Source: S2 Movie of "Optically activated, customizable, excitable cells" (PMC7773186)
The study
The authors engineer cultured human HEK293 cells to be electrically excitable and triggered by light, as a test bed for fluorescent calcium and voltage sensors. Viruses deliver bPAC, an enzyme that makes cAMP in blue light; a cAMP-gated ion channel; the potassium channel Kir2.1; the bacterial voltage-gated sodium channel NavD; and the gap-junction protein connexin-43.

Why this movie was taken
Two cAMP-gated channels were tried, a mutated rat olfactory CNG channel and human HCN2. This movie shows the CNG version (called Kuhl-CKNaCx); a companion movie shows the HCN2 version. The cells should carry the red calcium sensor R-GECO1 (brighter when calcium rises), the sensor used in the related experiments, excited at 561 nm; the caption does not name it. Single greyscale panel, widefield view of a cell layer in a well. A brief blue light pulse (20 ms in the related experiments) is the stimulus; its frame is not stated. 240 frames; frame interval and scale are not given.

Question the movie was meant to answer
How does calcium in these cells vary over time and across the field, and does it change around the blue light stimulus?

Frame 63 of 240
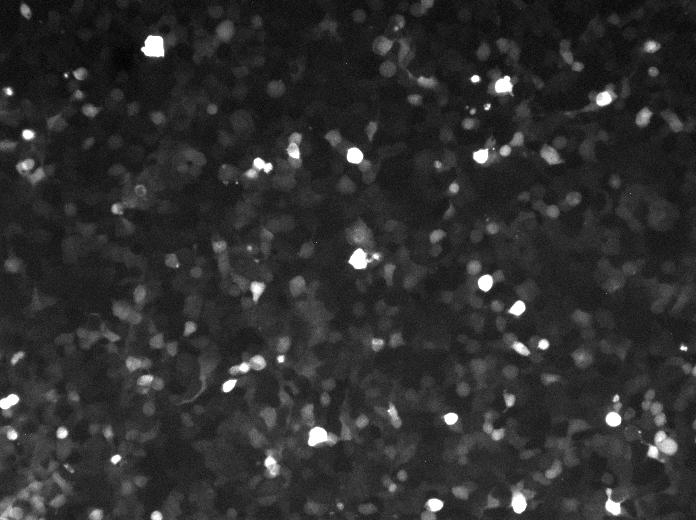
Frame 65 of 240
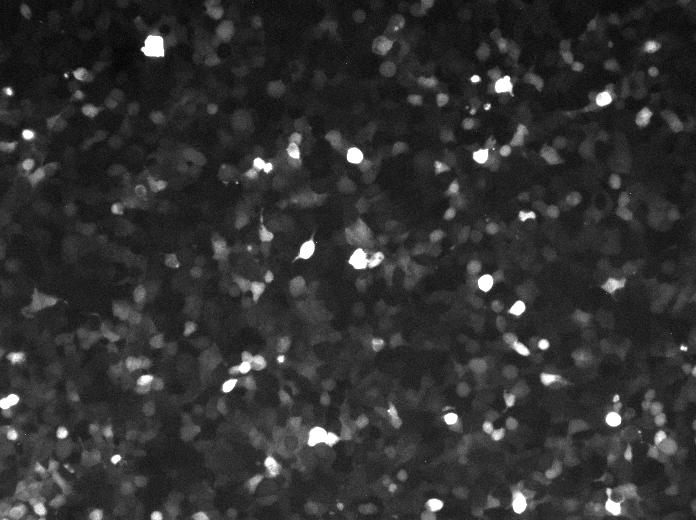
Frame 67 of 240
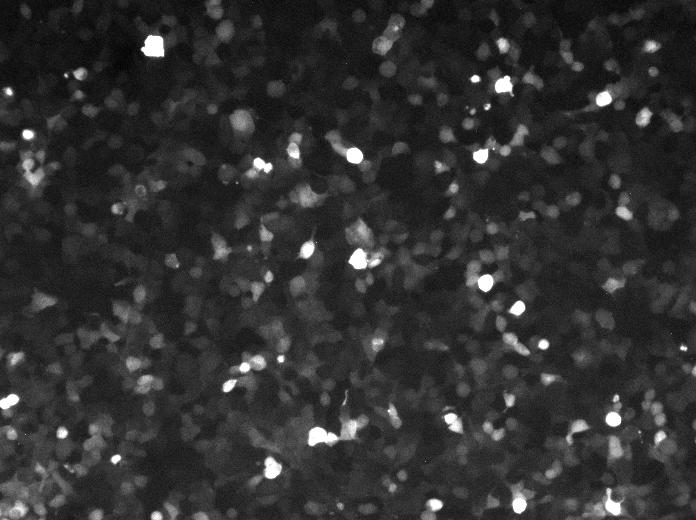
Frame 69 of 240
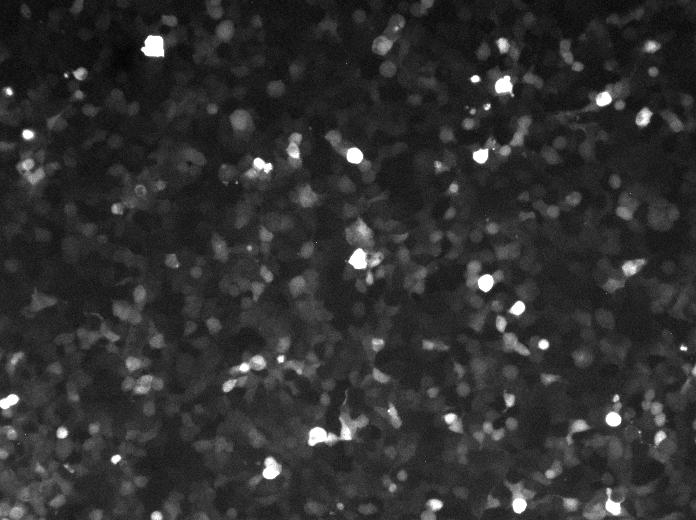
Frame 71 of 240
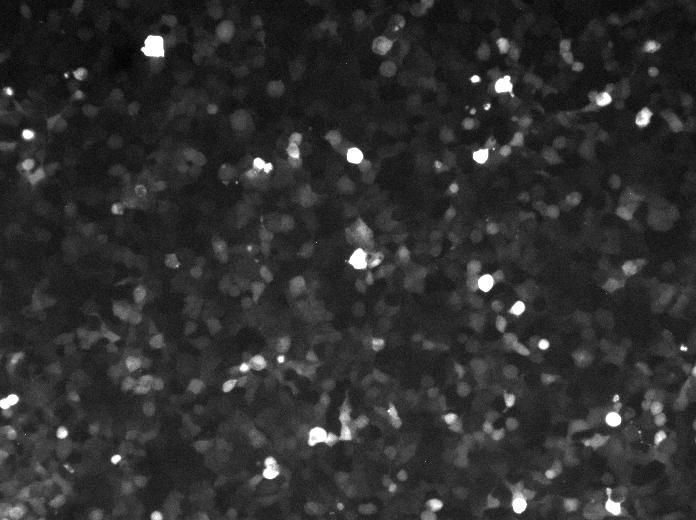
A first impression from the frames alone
The layer answers the first presumed blue flash and not the second. Seen: after the one-frame lift at frame 61, about half of the trackable cells raise calcium within ten frames. After the matching lift at frame 121, only about 7% do outside one local patch that was already starting, close to background. The companion HCN2 recording fails in the same way at the same frames, so CNG desensitisation alone is an unlikely cause. Inference: the refractory step is shared by both versions. Candidates are depleted or desensitised calcium stores, faster cAMP breakdown after the first pulse, NavD inactivation in cells left depolarised, loss of bPAC output, or a one-off response to blue light that does not use the engineered channel.

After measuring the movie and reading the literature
Cells answer first light flash, ignore the second
In three recordings of engineered human cells, a first blue flash raised calcium in 27-66% of cells but a second flash two to three minutes later did so in only 5-9%, although the images show the second flash arrived.

What is missing comes first: no recording here measures cAMP or voltage with calcium, so the failing step is inferred, not shown.

What happens is clear. One-frame whole-field brightenings mark frames 61 and 121 of the CNG movie. After the first, 204 of 456 cells (45%) raise calcium within ten frames; after the second, 34 (7.5%), against 3.7% on average and 6.8% at most at sham times between flashes. The second answer is thus barely above background. Copies of each cell's first response pasted at frame 121 were detected in 48% of cells, and in 26% at quarter size. Of the cells, 182 answered only flash 1 and 12 only flash 2.

Light arrived. R-GECO1 is photoactivated by blue light and relaxes within about a second, as the authors note. The lift in silent cells is 5.5%, then 6.3%.

It repeats in 2 of 3 other movies opened, the third unmeasured: HCN2, 378 then 50 of 575 cells, with a weak late rise to 12%; S4 at about 200 s, 62 then 11 of 229.

The paper's figures narrow the cause, in other wells. One trace shows cAMP rising again 120 s later, and another HEK study finds stable repeated cAMP pulses with a bPAC mutant. Two wells without CNG burst after pulse 1, as does one without connexin-43. At about 500 s, 2 of 4 wells burst again.

Evidence is not one-sided. Later events in flash-1 responders (56 of 204, 94 of 378, 21 of 62) are about as large as the first in S2, larger in S4, but only 0.38 as large in S3, which fits partly empty stores. In S4 responders fired less than non-responders between flashes. CNG 1e1 bursts twice, and the HCN-free wells do not show a clear first-only burst.

I favour, at about even odds, adaptation between cAMP and calcium with recovery over minutes. A cAMP-recruited IP3-sensitive store exists in HEK293 cells, but cAMP alone did not release calcium there.

The result is plotted in S6C, S7C and S8C but not remarked; the text speaks of coordinated activity after 'a' stimulus and stresses repeatability. New here are the paired single-cell count and the built-in proof of light. In these three wells the test bed was close to one-shot at two- to three-minute spacing.

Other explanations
1. Second pulse absent or much weaker: about 3%. Against: lift. In S4 responders it is slightly smaller (8.8 then 8.3%). It shows light at the sensor, not bPAC activation.
2. Flash-1 rise is R-GECO1 photoactivation: about 2%. Half-life under 1 s fits the lift, not a rise peaking about 5 frames later in 45% of cells. In S4 1-2% remains one frame after.
3. Less bPAC output or faster cAMP breakdown: about 15%. Against: Fig 1C; stable repeated cAMP responses of a bPAC mutant in HEK cells. Not measured in these wells.
4. CNG desensitisation: about 3%. Same in HCN2; two CNG-free wells burst once.
5. NavD inactivation or lasting depolarisation: about 7%. Text gives NavD inactivation as hundreds of ms; NavD-free cluster is a few events and one pulse only, so it does not test recovery. No voltage record.
6. Depletion or slow refilling of calcium stores: about 17%. S2 and S4 later-event sizes speak against; S3 (0.38) speaks for. A separate small cAMP-linked store is part of the main explanation.
7. bPAC-independent one-off blue light effect: about 3%. S1 Fig (two traces, no NavD or Cx) argues weakly against.

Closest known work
PMC7773186 (source, opened): S6C-S8C plot the same first-only burst, undiscussed. Nearest result.
PMC13360413 (opened at passages): nearest outside paper. Repeated light pulses of bPAC-F198Y in HEK293T. Same: repeated pulses, HEK. Differs: reads cAMP; responses stay stable and the first is the smaller.
PMC5276804 (opened at passages): in HEK293, cAMP unmasks IP3 receptors on a discrete store. Differs: PTH alone gave no calcium rise, no flash pairs.
PMC3586699 (opened at passages): R-GECO1 photoactivation, half-life 0.56-0.94 s; explains the lift only.
PMC6176052 (opened at passages): bPAC-CNG fusions; no paired-flash calcium failure in passages read.
PMC4294780, PMC5471599: abstract only.
Left as new: the single-cell paired count and the use of the lift as proof of light delivery. The phenomenon itself is plotted by the source. Nine searches found no paper stating it.

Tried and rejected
Missing second pulse (lift of similar size). Drift or display change (none; one-frame lift). Detector blind at frame 121 (injected copies found at full, half, quarter size). Delayed second response: S2 windows fall 7.2, 6.1, 4.8%; S3 rises to 12%, a weak late response; S4 reaches 8.7% at 20-30 frames, within its sham range. Different cells answering flash 2: 12 cells only. My first wording that the lift is proportional to brightness is dropped: per-cell correlation is weak, although pixel bins rise with brightness below saturation. Missing tests: cAMP or voltage with calcium, paired flashes without bPAC, varied intervals in one well. S5-S8 movies not opened.

